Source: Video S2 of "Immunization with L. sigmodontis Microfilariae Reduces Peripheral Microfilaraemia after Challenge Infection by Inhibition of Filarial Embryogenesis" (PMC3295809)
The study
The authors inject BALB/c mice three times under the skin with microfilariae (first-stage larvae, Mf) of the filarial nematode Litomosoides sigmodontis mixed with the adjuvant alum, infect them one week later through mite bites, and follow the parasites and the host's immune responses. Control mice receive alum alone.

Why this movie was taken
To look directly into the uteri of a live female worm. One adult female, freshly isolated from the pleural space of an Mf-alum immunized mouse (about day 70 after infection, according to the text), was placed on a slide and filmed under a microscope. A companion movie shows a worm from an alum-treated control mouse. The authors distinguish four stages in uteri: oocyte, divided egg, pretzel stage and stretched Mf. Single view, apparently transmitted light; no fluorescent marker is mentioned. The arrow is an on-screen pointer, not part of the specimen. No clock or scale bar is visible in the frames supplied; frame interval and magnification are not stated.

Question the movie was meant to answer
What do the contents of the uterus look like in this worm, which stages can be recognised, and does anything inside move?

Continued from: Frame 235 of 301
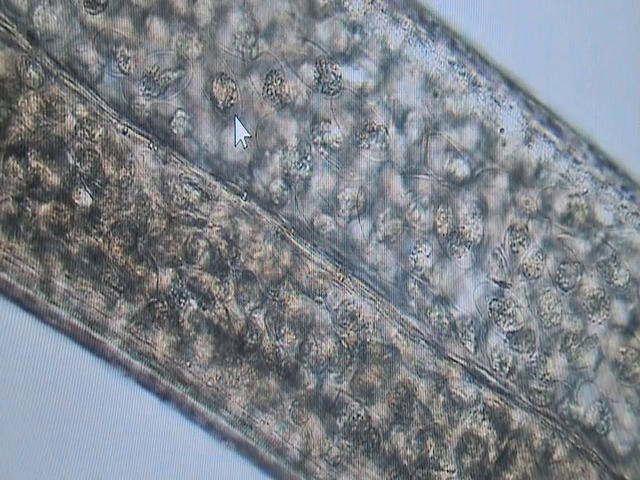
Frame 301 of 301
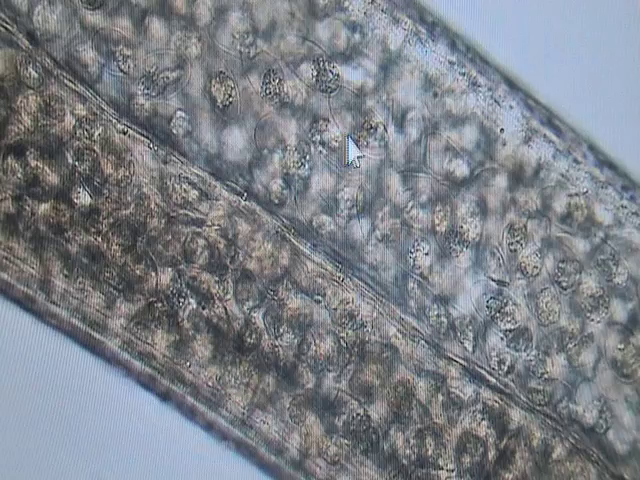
The uterine contents go on creeping to the end of the movie, in-focus eggs of the clearer branch advancing about four to seven hundredths of an egg length, with the partition and body wall still at rest; no embryo flexes. In the clustered clumps, the upper masses move two to three times as far as the small clump at their base, which again favours separate eggs or fragments over one divided egg. The pointer leaves the compact egg, rests on a round outline, and ends beside another pair of granular masses, so it was probably touring the contents.

That round outline is smooth and has a pale, almost granule-free interior, next to coarsely granular masses. It could be an egg envelope whose embryo has broken down, or an egg whose granules lie out of focus.

Overall, this stretch holds granular eggs or embryos carried passively, some enclosed in envelopes, with no recognisable pretzel, stretched microfilaria or larval movement. That fits embryogenesis stopping early, but one stretch of one worm cannot exclude later stages elsewhere. Attributing a block to host immunity requires counts from many females of both groups, because aborted embryos also occur in worms from unimmunized BALB/c mice (PMC12270307).

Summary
The female's paired uteri normally carry fertilised eggs toward the vulva as they cleave, fold into pretzels and stretch into microfilariae. Here two packed branches, probably the uteri, hold granular eggs or embryos, some in rounded envelopes.

The contents of both branches creep steadily along the worm, in the same direction, through the whole movie. From frame 53 to 301, in-focus eggs in the clearer branch cover roughly a fifth to a third of an egg length, and the darker branch's contents somewhat less, while marks on the partition and body wall stay put and in focus. A stage shift or refocusing therefore does not explain it. In each branch the movement is greatest along the middle and falls to almost nothing at the walls, as in soft material driven slowly through a resting tube. It is shared and directional, unlike larval wriggling; no embryo flexes and no squeeze or wave of contraction is visible. Real times are unknown because no frame interval is given, and the head end is not in view, so I cannot say whether the creep is toward the vulva.

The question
The movie answers partly. In the clearer branch (frames 53, 90 and 301), I see granular masses that could be oocytes, divided eggs or degenerating embryos. Envelopes standing clear of some favour fertilised eggs, but unresolved nuclei and cell borders prevent firm staging. I recognise no pretzel or stretched microfilaria in any frame. No embryo moves by itself: apart from the pointer, only the slow creep is found, whereas in the companion control movie slender larvae writhe in a dense band. The two movies show different stretches and magnifications may differ, so this is not a matched comparison. The darker branch cannot be staged, but it does not shimmer either. In *Brugia* the distal uterus normally holds only eggs and early embryos (PMC4095040), and aborted embryos also occur in worms from unimmunized BALB/c mice (PMC12270307), so one stretch of one worm cannot establish arrest or its cause.

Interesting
1. Eggs creep fastest in mid-tube while the walls stay still. Weak uterine transport, pressure from the slide or leakage further along could drive this. I am confident of the movement, unsure of its cause. Longer timed recordings without a coverslip, with and without a muscle paralytic, would help separate these.

2. The clustered clumps in the clearer branch do not travel together: the upper two advance about twice as far as the small clump at their base. This favours separate eggs or fragments at different depths over one divided egg. Two of the three neighbouring compact eggs also look slightly narrower by frame 301, perhaps because they roll as they are carried. Confidence is moderate for the slip and low for the rolling; repeated focal stacks would show each egg's true shape.

3. Wide, pale, rounded envelopes lie beside compact eggs, and one near the three neighbours becomes clearer by frame 301. They could be swollen envelopes or remnants of degenerated embryos. The outlines are convincing, their emptiness is not, since focus may reveal or hide contents. DNA and viability staining of dissected uteri, with electron microscopy and comparison along the uterus in control worms, would test this.

